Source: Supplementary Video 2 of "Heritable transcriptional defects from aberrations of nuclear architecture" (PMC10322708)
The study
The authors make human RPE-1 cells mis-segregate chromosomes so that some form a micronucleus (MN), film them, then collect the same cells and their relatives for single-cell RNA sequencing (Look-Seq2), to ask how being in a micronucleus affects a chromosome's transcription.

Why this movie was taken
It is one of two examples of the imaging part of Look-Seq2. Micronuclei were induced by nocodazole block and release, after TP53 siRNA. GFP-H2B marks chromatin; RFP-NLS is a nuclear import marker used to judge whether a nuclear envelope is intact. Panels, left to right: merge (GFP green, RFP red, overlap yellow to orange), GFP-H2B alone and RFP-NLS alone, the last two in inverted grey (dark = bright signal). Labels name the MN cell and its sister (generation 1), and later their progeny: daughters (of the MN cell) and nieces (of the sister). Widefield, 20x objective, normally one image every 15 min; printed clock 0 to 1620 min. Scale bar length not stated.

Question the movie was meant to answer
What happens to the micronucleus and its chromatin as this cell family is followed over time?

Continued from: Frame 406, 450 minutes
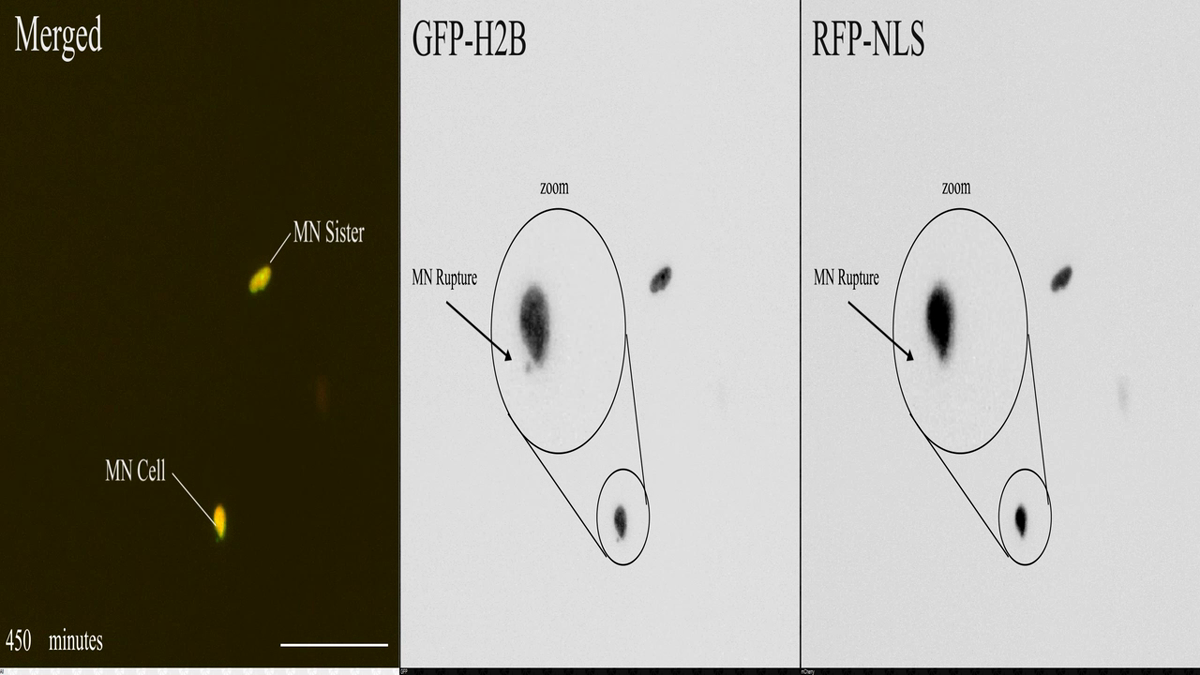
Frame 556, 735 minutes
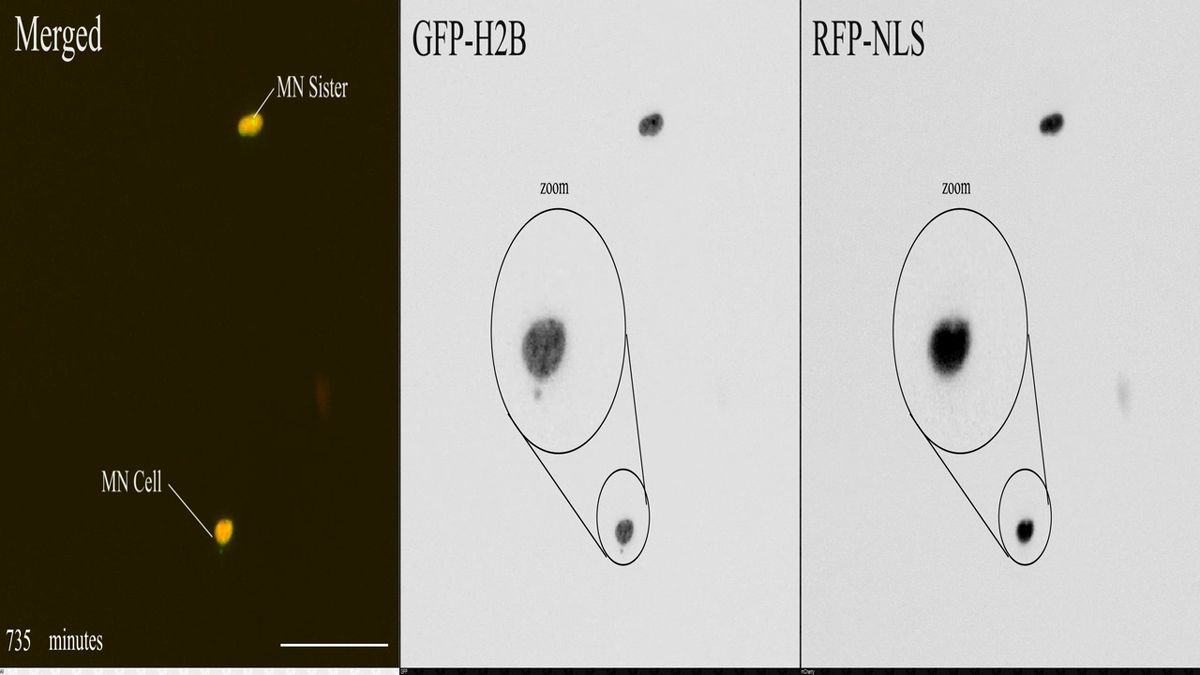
The micronucleus remains ruptured and compact, staying near the same end of the main nucleus, away from the sister, for nearly five hours. Its H2B spot is clear of the nucleus at 600 minutes, close again by 645, and separated by a small gap at 735, with no matching RFP-NLS spot. Disappearance of the rupture label therefore does not mean repair: more than ten hours after it first appeared, there is still no sign of restored import. This sustained association suggests confinement near the nucleus, perhaps by the cytoskeleton, more than free drift.

The main nucleus changes from narrow and tapered to broader and rounder by 600 minutes, with paler H2B but strong RFP-NLS. The cell has probably spread or relaxed its elongating forces; its modest change in projected area gives little evidence of growth.

The sister keeps migrating away, and its RFP-NLS rises relative to H2B, fitting continued reporter synthesis and import. Its notch returns intermittently, so a persistent lobe seen at changing angles is again plausible. Both cells remain in interphase.

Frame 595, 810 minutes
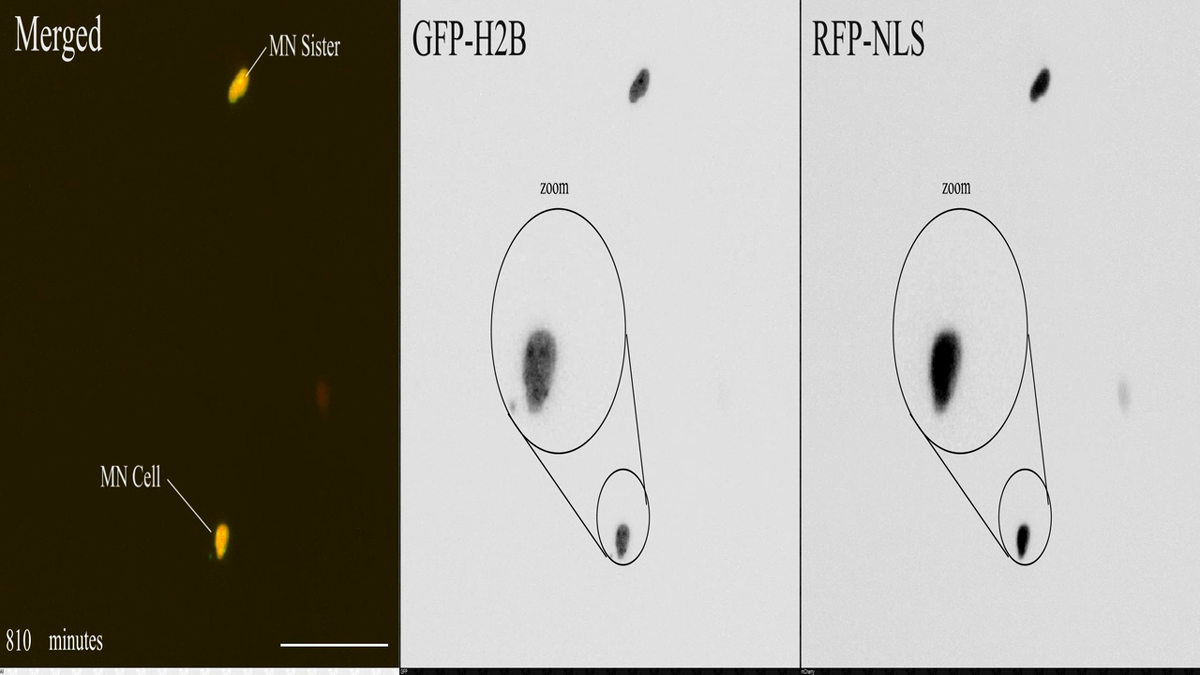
The micronucleus still shows no restored import, 11.5 hours after the rupture label, and it stays with the main nucleus while that nucleus is reshaped. By 810 minutes its compact H2B spot lies clear of the nucleus, beside the tapered end away from the sister, with no matching RFP-NLS spot. It was beyond that end at 735, so the main nucleus has probably lengthened past it. This fits a body held nearby in the cytoplasm but not rigidly fixed to one point on the nucleus, though the spot is hard to follow at 795.

The main nucleus turns from round to lobed by 750–765 minutes, then becomes long and tapered by 795. RFP-NLS stays nuclear throughout, and the lobe merges back without leaving a separate body, so this is probably reversible bending by cytoskeletal forces as the cell elongates. The sister's nucleus also lengthens and rotates as that cell migrates on. Neither cell shows mitotic envelope breakdown.

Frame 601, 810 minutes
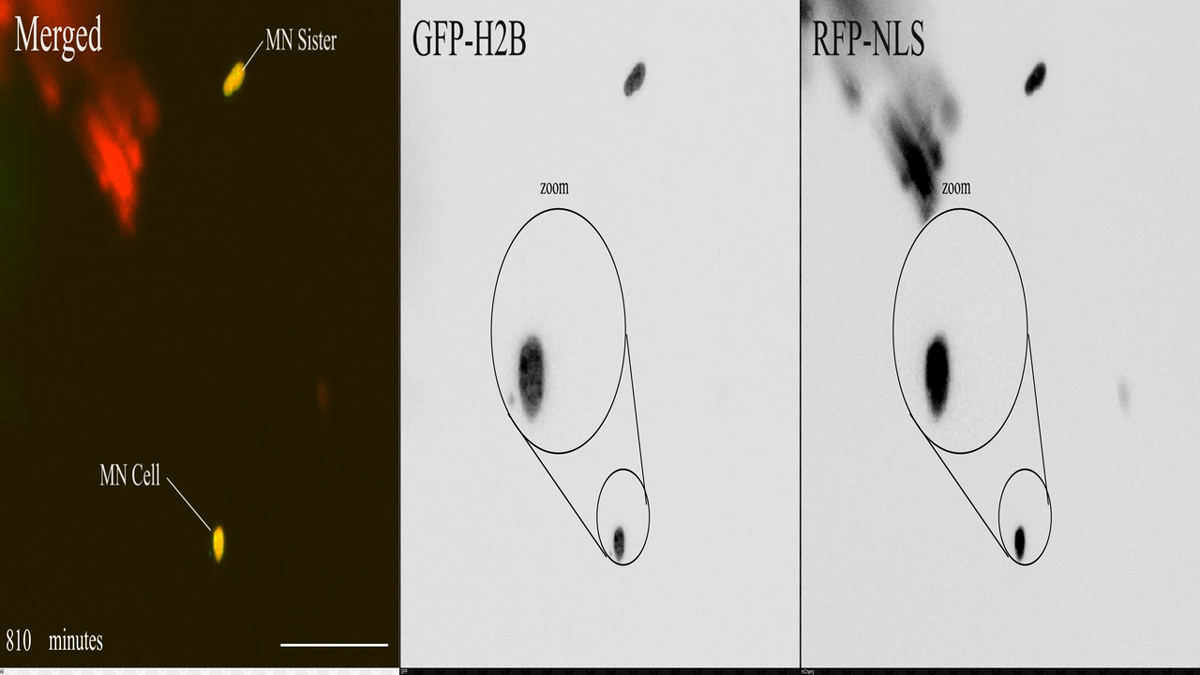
The micronucleus still shows no restored import, and its chromatin remains one compact body beside the main nucleus. The printed clock reads 810 minutes again, but both nuclei have shifted and changed shape, so this is probably the next time point, about 15 minutes later. The H2B spot keeps its place along the flank of the nucleus, near the end away from the sister, and no RFP-NLS spot matches it. That extends the evidence for lasting rupture by one observation, and weak import could still be missed.

The main nucleus loses some of its taper and becomes a narrow ellipse with RFP-NLS still concentrated inside, so its envelope stays sealed as the cell probably continues to change shape. The sister's nucleus is also sealed and has moved slightly farther away. The irregular, blurred RFP-channel signal that appears abruptly has no matching H2B chromatin, so it is most likely drifting fluorescent debris and not import marker released from a nucleus.

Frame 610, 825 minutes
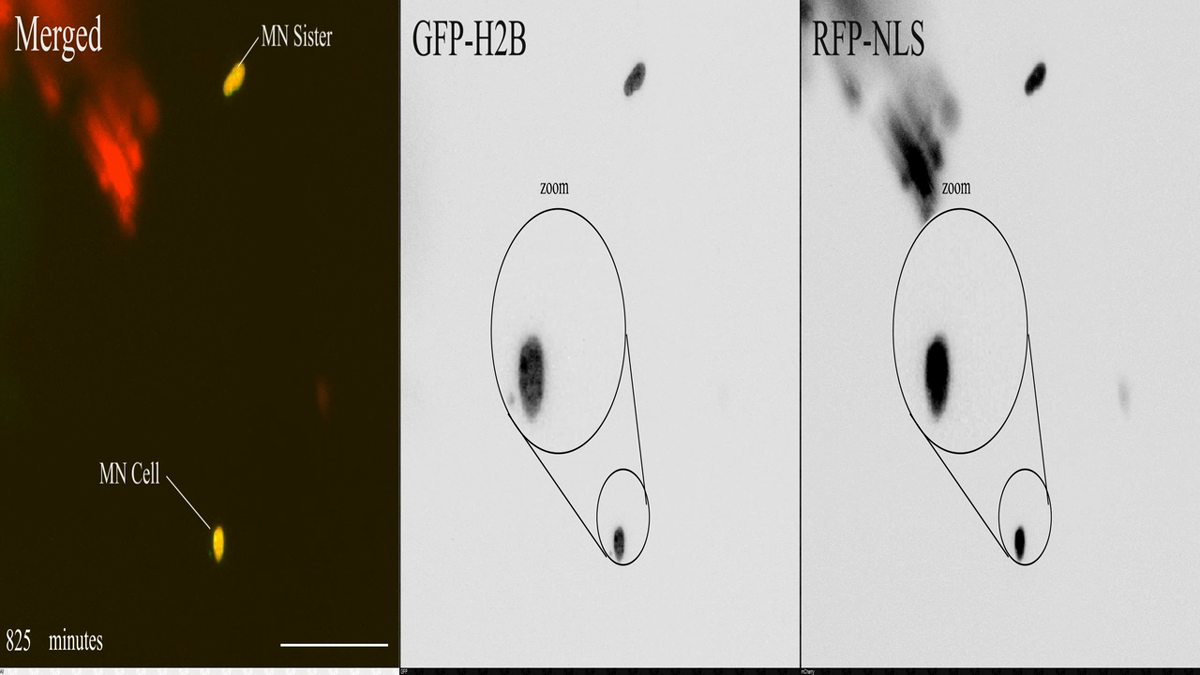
The cells have not moved on: the clock now reads 825 minutes, but both nuclei, the micronucleus and even the drifting debris are exactly where they were. This is the image already described under the repeated 810 label, which supports my guess that it was the next time point with a late label. It therefore adds no new observation of the rupture.

The held view still shows a small H2B-positive body beside the MN cell's main nucleus with no matching RFP-NLS spot, now datable to about 11.75 hours after the rupture label first appeared. In the main nucleus, H2B is slightly patchy, while RFP-NLS fills the whole outline. That fits interphase chromatin of uneven density inside a sealed envelope, with no sign of mitotic entry, although fine texture is unreliable at 20x.

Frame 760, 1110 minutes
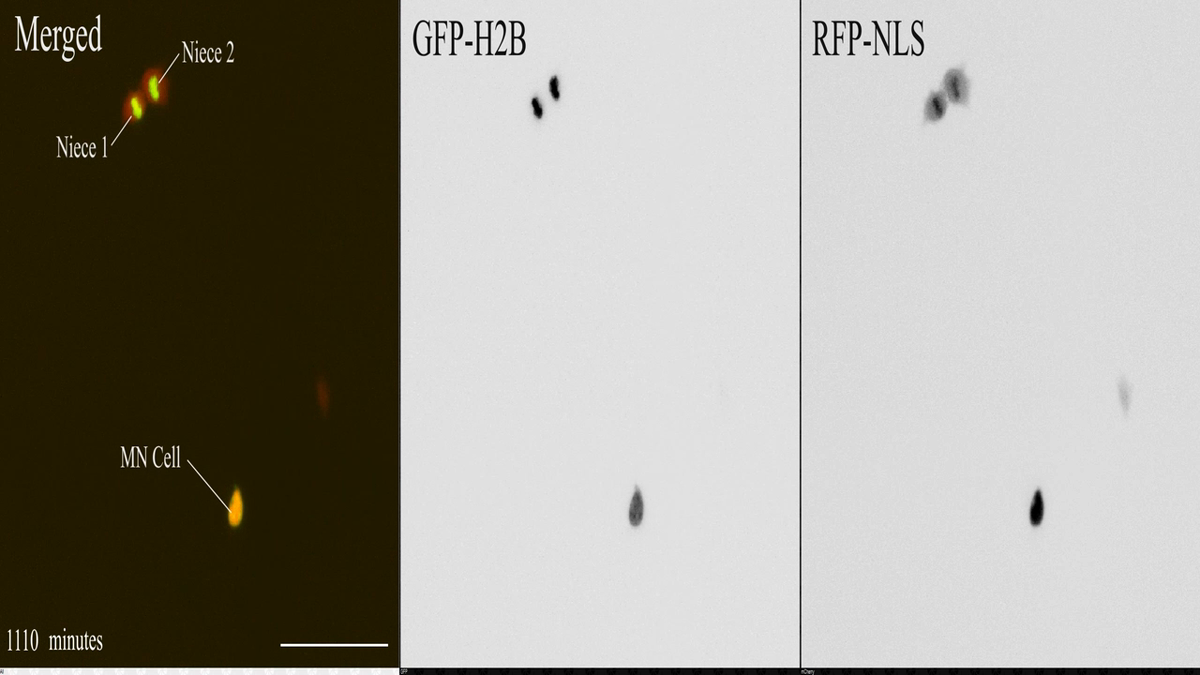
The sister has gone through mitosis about 18 hours into filming, while the MN cell remains in interphase. Its nucleus was still sealed at 1065 minutes. By 1080 its H2B chromatin is condensed and RFP-NLS fills the rounded cell, so the envelope has broken down; at 1095 the chromosomes form one compact plate, probably metaphase; and by 1110 they are two compact, parallel plates in adjoining cell bodies, the nieces. Envelope breakdown to segregation therefore took about half an hour, a normal pace. RFP-NLS fills both bodies, and its stronger signal over each plate may mean import is restarting, or that reporter binds chromatin. The plates look balanced with no visible laggard, placing the nieces in late anaphase or telophase.

The MN cell's main nucleus retains RFP-NLS. Its micronucleus stayed at the end away from the sister until about 870 minutes, was hidden against the nucleus at 885, and from 900 stands at the sister-facing end, still without matching RFP-NLS through 1065. It has switched ends again, now as the nucleus rounds up. From 1080 it lies against the tapered tip, hard to separate, probably through overlap. The MN cell lags its sister, but sisters often differ in timing, so one pair cannot show that the micronucleus delays the cycle.

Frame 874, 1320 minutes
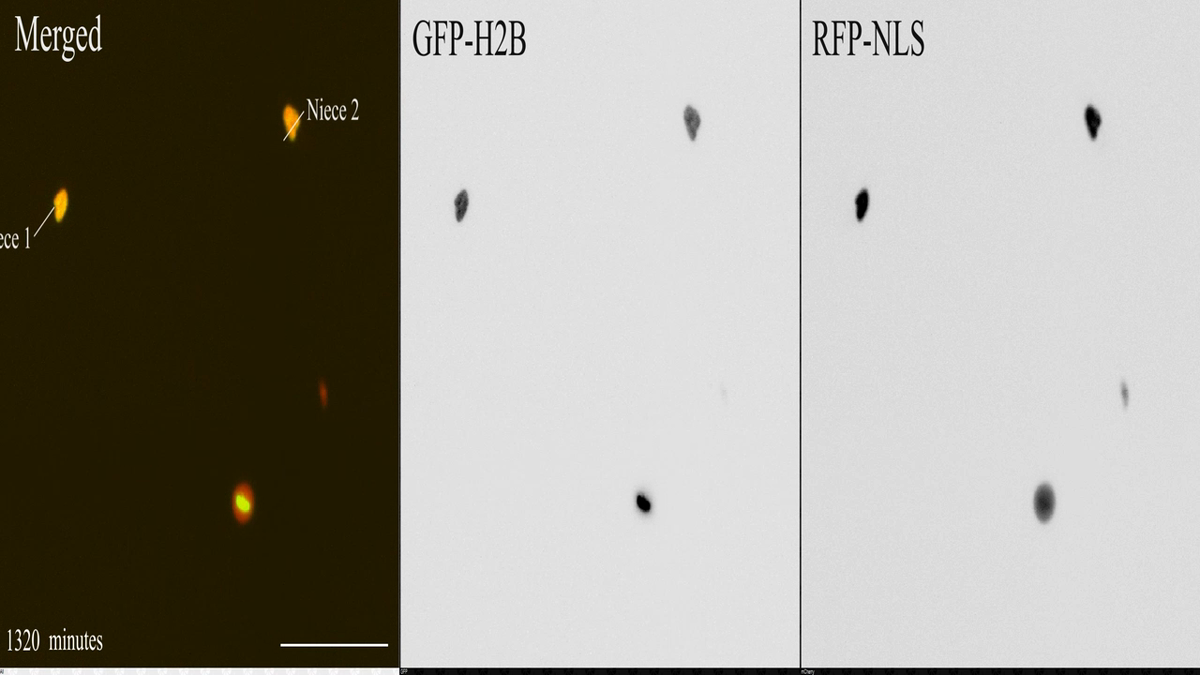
The MN cell has entered mitosis, about 3.75 hours after its sister did. Its nucleus was still sealed, though compact, at 1290 minutes. By 1305 its H2B chromatin is condensed with a paler centre and RFP-NLS fills the rounded cell, which fits envelope breakdown and prometaphase; by 1320 the chromosomes form one dense, narrower mass, probably a metaphase plate.

The ruptured micronucleus has not prevented mitotic entry in this TP53-depleted cell, and it lasted almost to that point. Its H2B spot is resolved at 1125 minutes and again from 1185 to 1275 near the sister-facing end of the nucleus, never with matching RFP-NLS. It is no longer distinct in the compact cell at 1290 or afterwards, so its chromatin may have joined the mitotic mass or be hidden by it. It therefore showed no restored import for about 18 hours after losing its reporter.

The nieces had rebuilt import-competent nuclei by 1125 minutes, one image after their plates separated, and then migrated apart. Niece 1's nucleus has a paler centre that largely fills by 1320; in other cells, chromosomes clustered around a spindle pole leave such ring-shaped nuclei. RFP-NLS shows no strong concentration over the MN cell's mitotic chromatin, so restarting import better explains the nieces' signal at 1110 than chromatin binding.

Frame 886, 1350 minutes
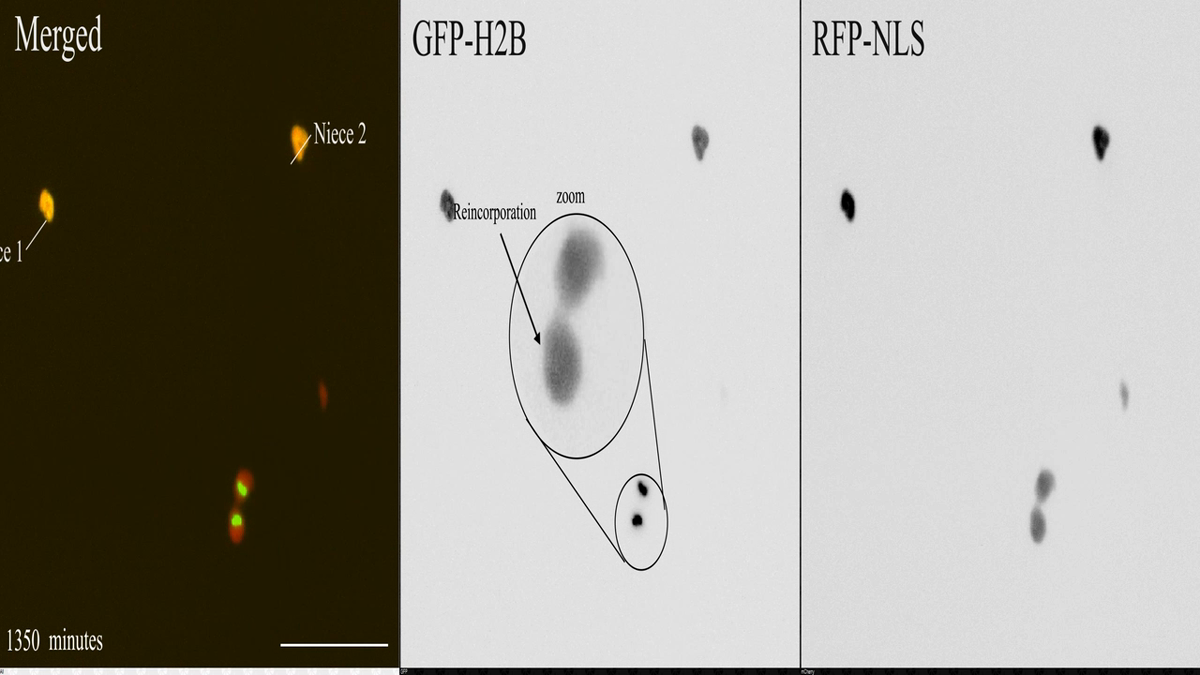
The MN cell has segregated its chromosomes and is cleaving, giving it a chance to bring the micronuclear chromatin back with the main genome. Within 15 minutes the single mitotic mass became two compact H2B masses in adjoining bodies joined by a narrow neck, the cleavage furrow. RFP-NLS still fills both bodies without marked concentration over chromatin, so import has not clearly resumed, which suggests late anaphase or early telophase. The image is unchanged from 1335 to 1350 minutes, so this is one observation.

The authors mark reincorporation in one daughter. The micronuclear chromatin could have been captured by the spindle, or simply lain close enough to one chromosome mass to share its new envelope. Neither is assured: in p53-depleted RPE-1 cells, chromatids from micronuclei often build poor kinetochores and misalign, and only 29% of micronuclei were reincorporated at the next division (PMC6051344). No third H2B body is visible, which fits reincorporation but cannot show which daughter received it; faint chromatin could be hidden. The enlarged view looks like the RFP-NLS cell outlines, so it cannot by itself demonstrate chromatin joining. Reincorporation may restore a sealed nuclear environment, but whether transcription recovers requires the sequencing.

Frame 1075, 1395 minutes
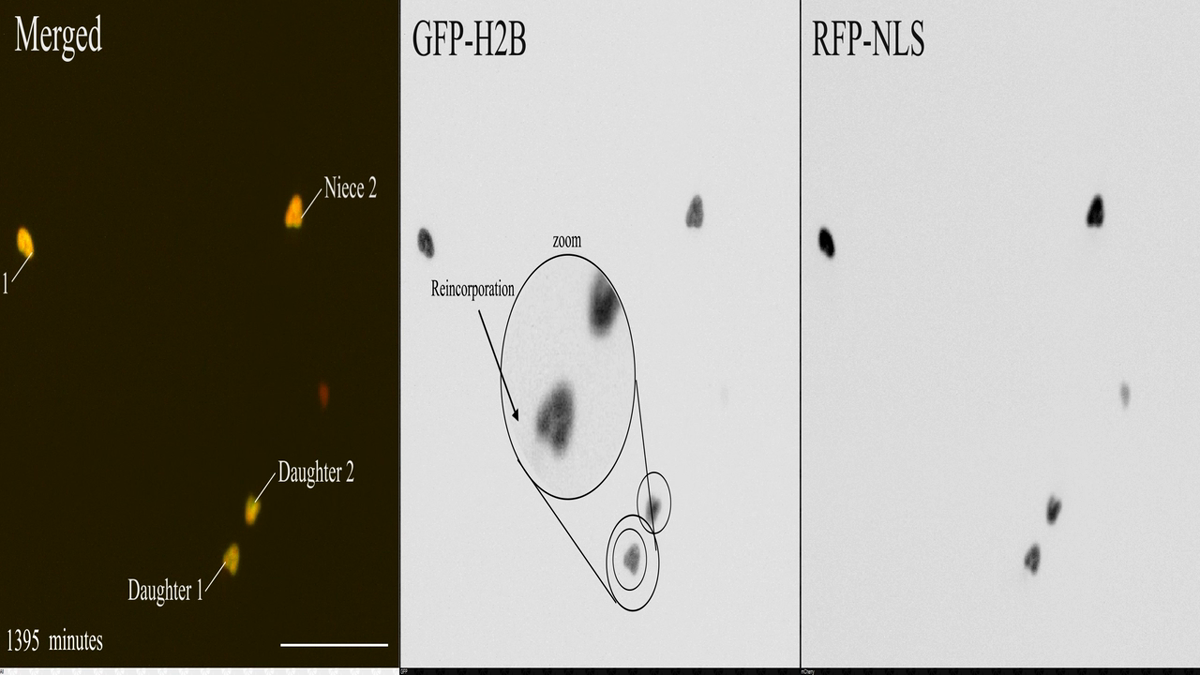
The MN cell's two daughters have finished dividing and rebuilt import-competent nuclei. Import restarts fast: RFP-NLS filled both bodies in the telophase image, but in the very next one, about 15 minutes later, it is already concentrated over each chromatin mass with only a faint remainder in the cytoplasm. The daughters do not decondense in step. At first Daughter 1's nucleus is larger and paler while Daughter 2's chromatin is still dense and V-shaped; by 1395 both are expanded, which fits early G1. By 1365 the two nuclei together hold nearly all the RFP-NLS of the mitotic cell, so neither daughter shows a gross import defect. The held view at 1395 is one observation.

No H2B spot lacking RFP-NLS stands apart from either daughter, which supports reincorporation, although faint chromatin could still be missed. The authors place it in Daughter 1, whose nucleus is lobed on the marked side and imports throughout. The lobe could hold the former micronuclear chromosome, but these markers cannot identify it. Daughter 2 and Niece 2 are also notched, so uneven packing of chromosomes after anaphase, or bending, would explain it equally well.

If reincorporation occurred, the chromosome is back inside a sealed nucleus, but any damage or altered chromatin it acquired may persist. The nieces stay sealed and keep migrating.

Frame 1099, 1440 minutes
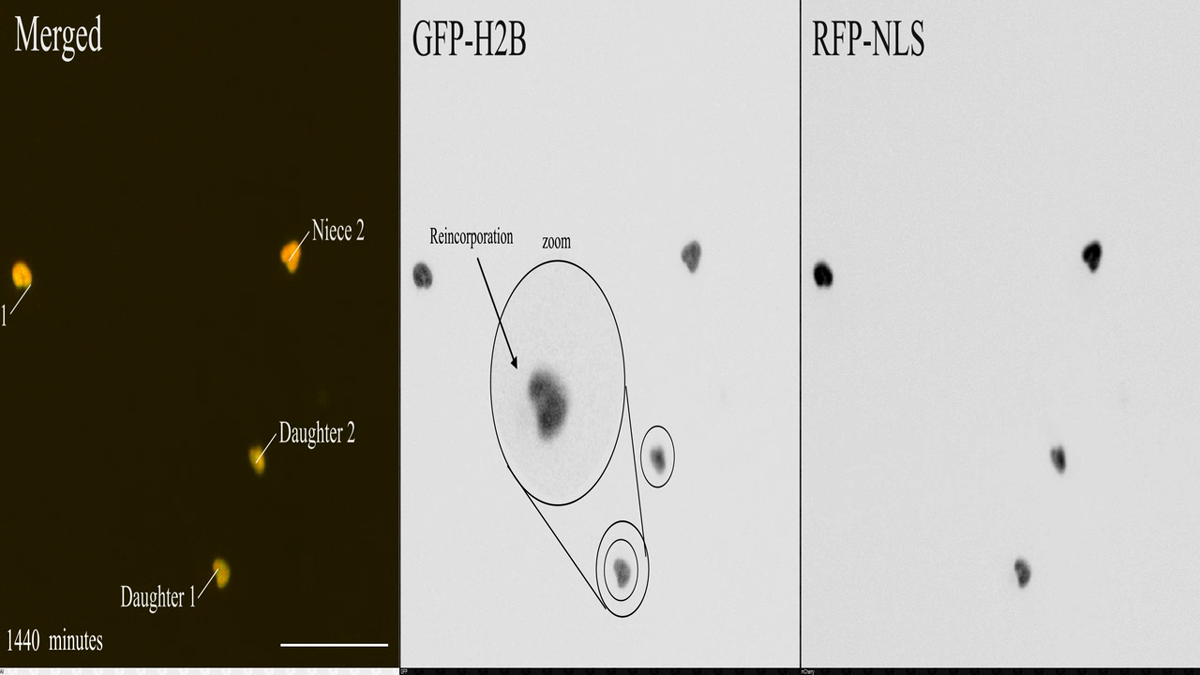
The two daughters are separating as early G1 cells, and Daughter 1 still shows no sign of expelling chromatin. The gap between their nuclei roughly doubles over 45 minutes, most likely because the cells respread and migrate in opposite directions after division. Both keep RFP-NLS over their H2B chromatin, so the new envelopes stay sealed.

Daughter 1's lobe becomes less distinct around 1410–1425 minutes, then a clear notch sets off a lobe again at 1440. It remains continuous with the nucleus, and no H2B spot lacking import stands apart, which supports the authors' reincorporation label. Because the shape changes so readily, rotation or bending may explain it, and the lobe is weak evidence for where the former micronuclear chromosome sits.

The daughters carry less RFP-NLS relative to H2B than the nieces, and age alone does not explain it: the nieces held about half as much again in total when they were equally young. Much of the difference was inherited, because the MN cell entered mitosis with only about two thirds of the RFP-NLS its sister had. Why the MN cell made or kept less is not shown here. Both nieces' nuclei are also notched yet sealed, so lobing is not specific to the micronucleus lineage.

